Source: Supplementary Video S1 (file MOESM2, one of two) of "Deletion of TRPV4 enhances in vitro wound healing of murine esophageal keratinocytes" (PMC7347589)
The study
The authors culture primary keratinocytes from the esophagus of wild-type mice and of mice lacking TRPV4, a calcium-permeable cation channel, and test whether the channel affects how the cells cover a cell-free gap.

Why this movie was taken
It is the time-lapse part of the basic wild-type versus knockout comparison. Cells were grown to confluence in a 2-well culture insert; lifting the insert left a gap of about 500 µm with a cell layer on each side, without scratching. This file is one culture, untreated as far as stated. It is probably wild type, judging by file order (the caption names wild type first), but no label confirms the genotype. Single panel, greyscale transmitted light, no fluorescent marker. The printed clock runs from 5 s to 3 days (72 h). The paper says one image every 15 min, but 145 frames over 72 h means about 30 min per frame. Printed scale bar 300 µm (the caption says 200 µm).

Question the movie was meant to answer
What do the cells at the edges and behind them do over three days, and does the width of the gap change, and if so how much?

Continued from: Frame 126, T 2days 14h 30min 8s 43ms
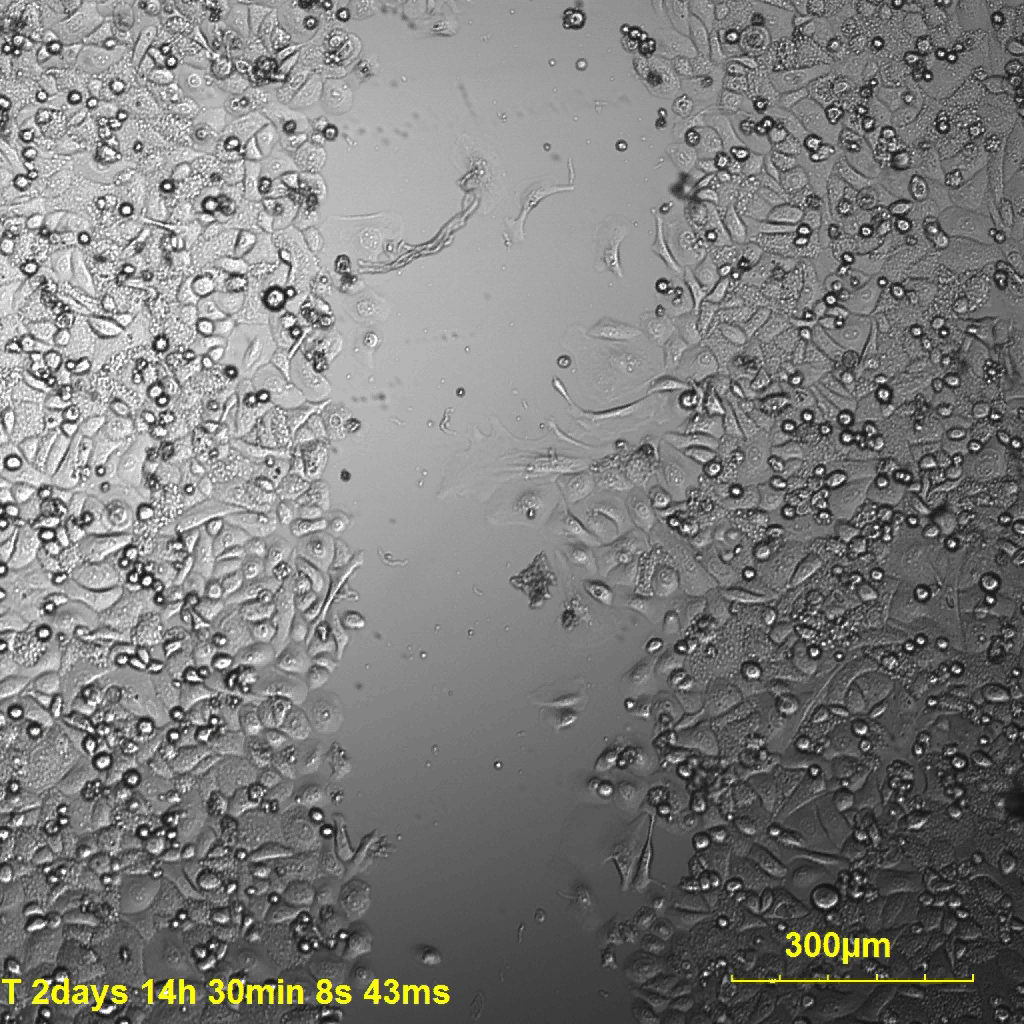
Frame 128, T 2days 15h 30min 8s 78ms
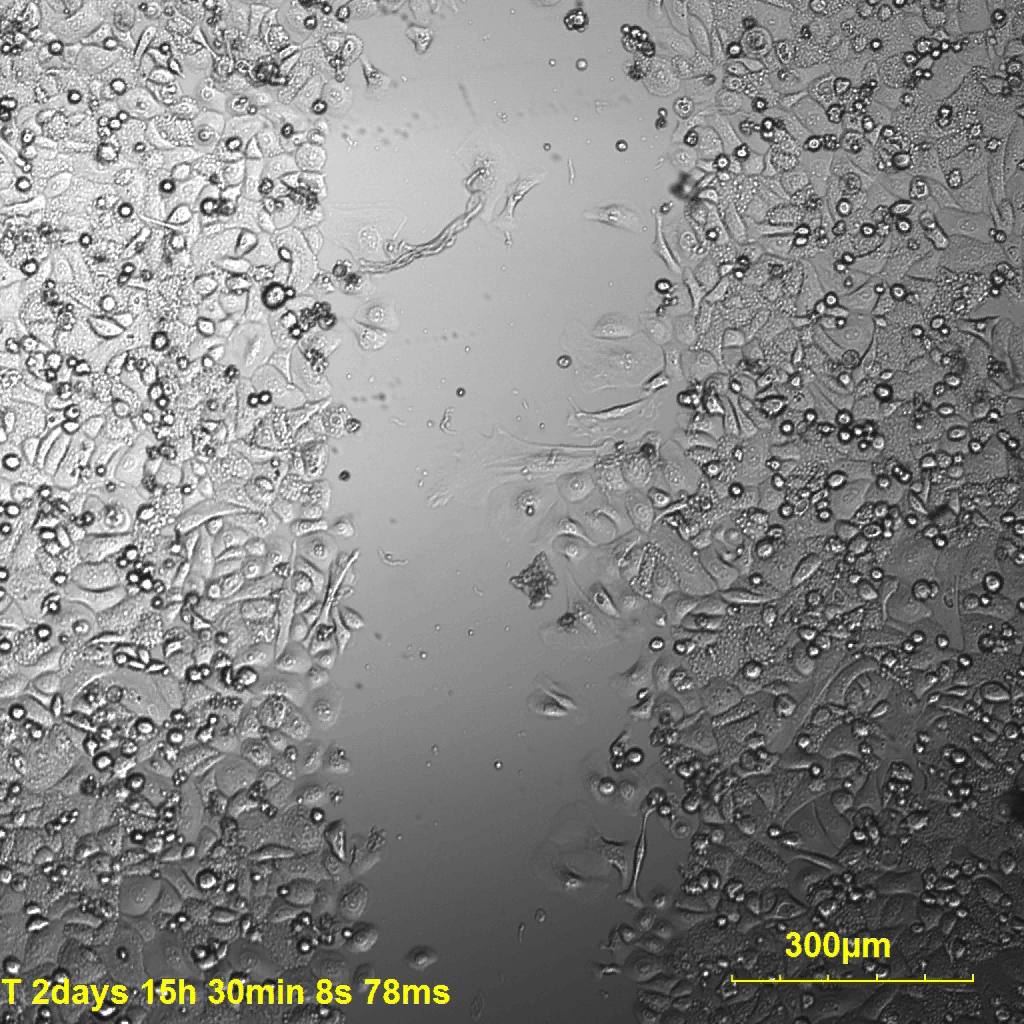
Keratinocytes in the gap let go at the rear, and where they spread they do so locally. The tail of the mid-gap spindle came free by 63 h from the spot where it had ended, just beside a small rod of debris that has lain there since the first hours, and drew in by about 25 µm; by 63 h 30 min the body lay beside the strand's tip. The tail had probably stuck there more firmly than it could be released, until actomyosin tension pulled it off. The compact cell nearer the facing sheet turned and moved about 40 µm, mostly along the gap, and the curved process above the skirt lost its upturned end.

Low on the facing side, a flat fan, probably a lamellipodium, opened toward the gap, while the skirt gained at most about 10 µm. The closest crossing is still roughly 120 µm, and most borders have not moved.

On the notched side, the forked process withdrew, but the two round outlying cells below the strand respread into an angular, touching pair, perhaps rebuilding a cadherin contact. The large sphere there is still single.

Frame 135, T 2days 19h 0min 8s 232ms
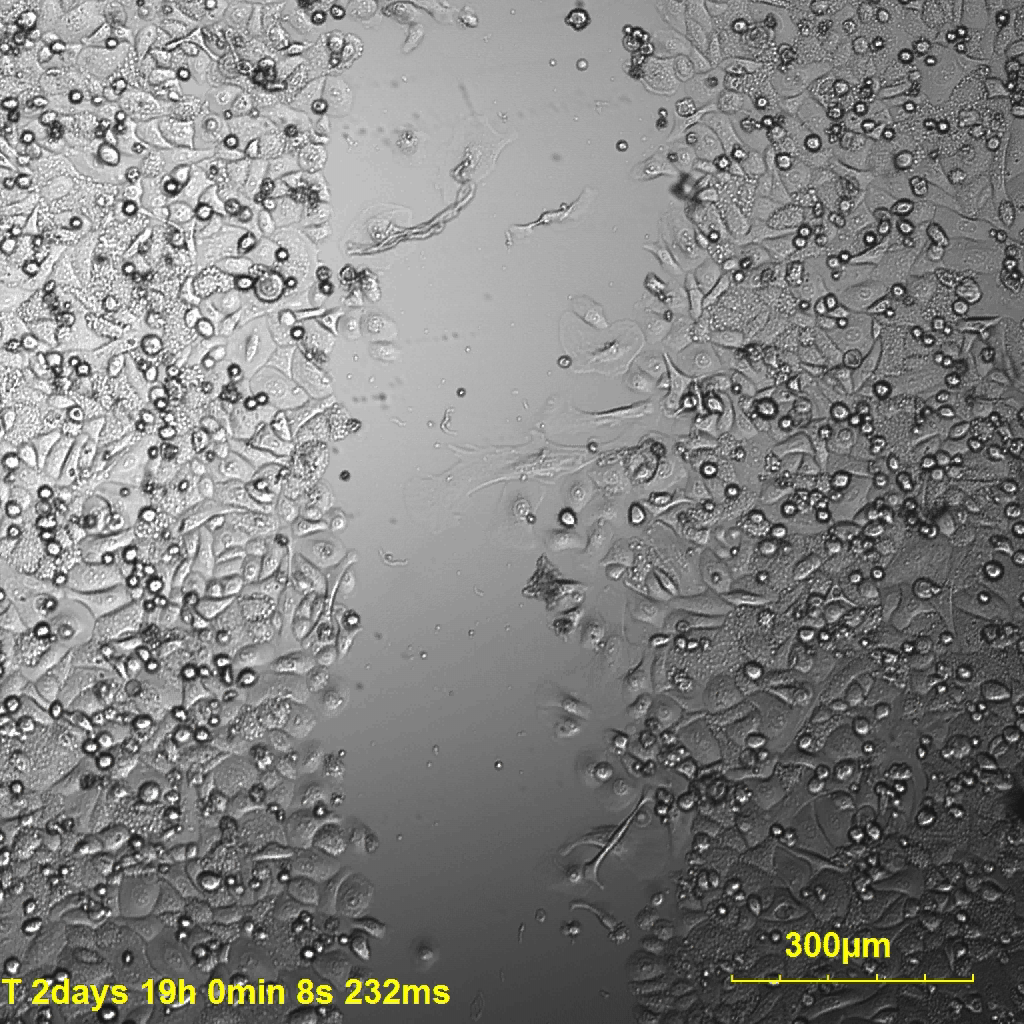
Keratinocytes at the notched margin now divide as well as crawl. Of the touching pair below the strand, one cell was a smooth sphere by 64 h and two bodies lay there by 64 h 30 min; one had flattened by 65 h while the other stayed blebbed until about 66 h and then spread, so this is probably a mitosis on nearly bare plastic. Behind them, an edge cell elongated outward by 66 h 30 min and now lies almost against the group.

Mid-gap, what is probably the same spindle has stretched back toward the facing sheet, passing the rod of debris its tail had left and apparently carrying it along, so its front-rear polarity has apparently reversed. The strand's freed base has shifted outward, leaving its dark clump behind, which again fits traction at the tip.

The facing skirt's faint front has advanced slightly, leaving roughly 100 µm at the closest crossing. The fan low on that side partly withdrew, and most borders have not moved. The large sphere looks paler and swollen but is undivided, still favouring death over mitosis.

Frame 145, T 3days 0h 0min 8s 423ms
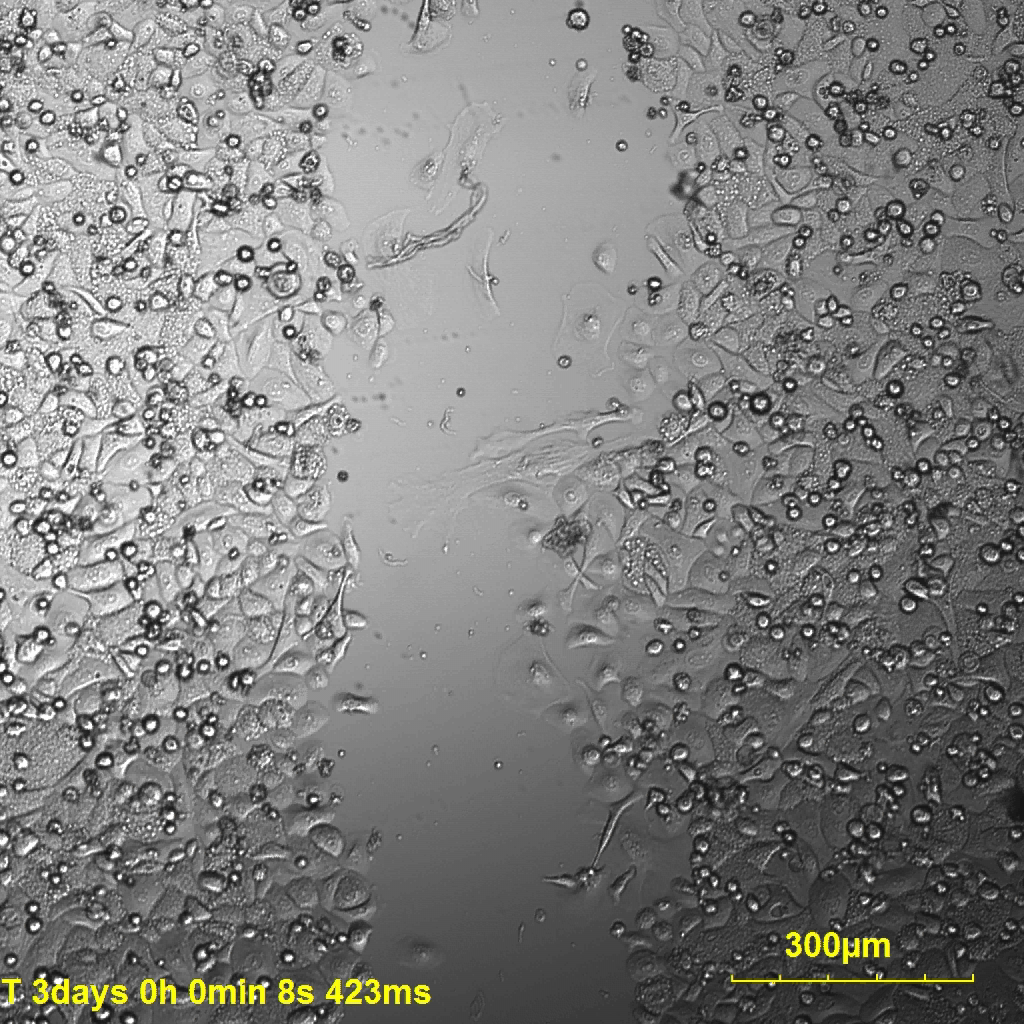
After three days the keratinocytes have narrowed the gap by about a third but not closed it: the continuous borders now average roughly 300 µm apart, and the facing sheet supplied most of the gain. The last five hours keep the same patchy spreading. Above the skirt, a tapered cell widened by about 69 h 30 min and now runs beside it as a second broad protrusion. The skirt's faint front leaves roughly 80 µm at the closest crossing. Lower down, previously rounded outlying cells have flattened, leaving about 200 µm there; other crossings are about 210-330 µm, and only high up do they stay near 360-430 µm.

Division now adds cells to newly covered surface. Behind the skirt, a cell that was a sphere at 67 h had split by 67 h 30 min, and its daughters were spread by 68 h 30 min. Nearby, the facing cells reached the mid-gap debris clump and dragged it about 60 µm in the last 90 min, a plain sign of traction.

Isolated cells still change direction. The mid-gap spindle turned along the gap and returned toward the strand. Another outlying cell narrowed by 68 h 30 min, shifted about 45 µm and respread beside the strand's fan, perhaps making contact.

So motility and division were present throughout, but coordinated sheet advance was rare. Strong junctions or poor matrix could explain this; one culture without a knockout comparison cannot assign TRPV4 a role.

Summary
Esophageal keratinocytes held together by junctions and matrix adhesions can cover free surface by crawling, spreading and dividing; here these processes were only loosely coupled. For about 7 h the borders stayed 450-470 µm apart, while cells behind them rounded, split and flattened within about an hour, from the first half hour on. From 7-15 h, edge cells, mainly on the facing side, made local protrusions, and single cells crawled out, often stalling or reversing. From about 33 h small groups left that edge, and by 51 h a thin, broad skirt, probably lamellipodial, reached about 225 µm past the old line with cells filling in behind. The notched side released cells mainly after 53 h. Division reached the free margin by 33 h and cells beyond the old line by 64-68 h. Round cells accumulated over both sheets throughout. At 72 h the gap was open. Division added cells without comparable outward advance; strong junctions, poor adhesion or cell loss could explain this.

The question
The movie answers this clearly for behaviour and fairly well for amount. Edge cells lag, then protrude, crawl, recoil and sometimes escape; cells behind divide, rearrange and fill in locally, but rarely advance as a sheet. The gap narrows unevenly but steadily without closing: the continuous borders average about 465 µm apart at the start, 430 at 24 h, 400 at 33 h, 355 at 51 h, 335 at 60 h and 300 at 72 h. That is about a third, or some 40-45% if outlying cells are counted. The facing border gained about 125 µm on average and the notched one about 50 µm; the skirt leaves about 80 µm at its closest crossing. One unlabelled culture cannot reveal TRPV4's effect.

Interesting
First, round, refractile cells become roughly three times as numerous over both sheets by 60 h, beside flat granular areas. Production may be directed upward into shedding or differentiation, or many cells may be dying. The increase is clear, its cause is not; it also occurs in the study's companion culture, so it need not be what holds this gap open. Live caspase and DNA reporters, with keratin 14 and keratin 13 staining, would separate death, mitosis and differentiation.

Second, a cell at the tip of a peeled strand spread and hauled it more than 100 µm, and cells later dragged a debris clump. Bare plastic therefore supports traction, and the companion culture (genotype also unlabelled, initial gap nearer 390 µm) covered nearly all its gap in about two days, so the surface is not the whole limit. Strong anchorage within the sheet is an alternative: in epidermal keratinocytes, deposited laminin-332 matrix holds cells tightly and slows migration, whereas the purified, unassembled protein promotes it [PMC3341393]. Traction microscopy on gels with or without laminin-332 would test this.

Third, gap cells differ: lone spindles recoil and reverse, while the thin skirt persists with cells behind it. Neighbour contact may stabilise polarity, or the spindles may be contaminating fibroblasts; this is uncertain. Staining for keratin 14, E-cadherin and vimentin, plus E-cadherin blocking during tracking, would help decide.

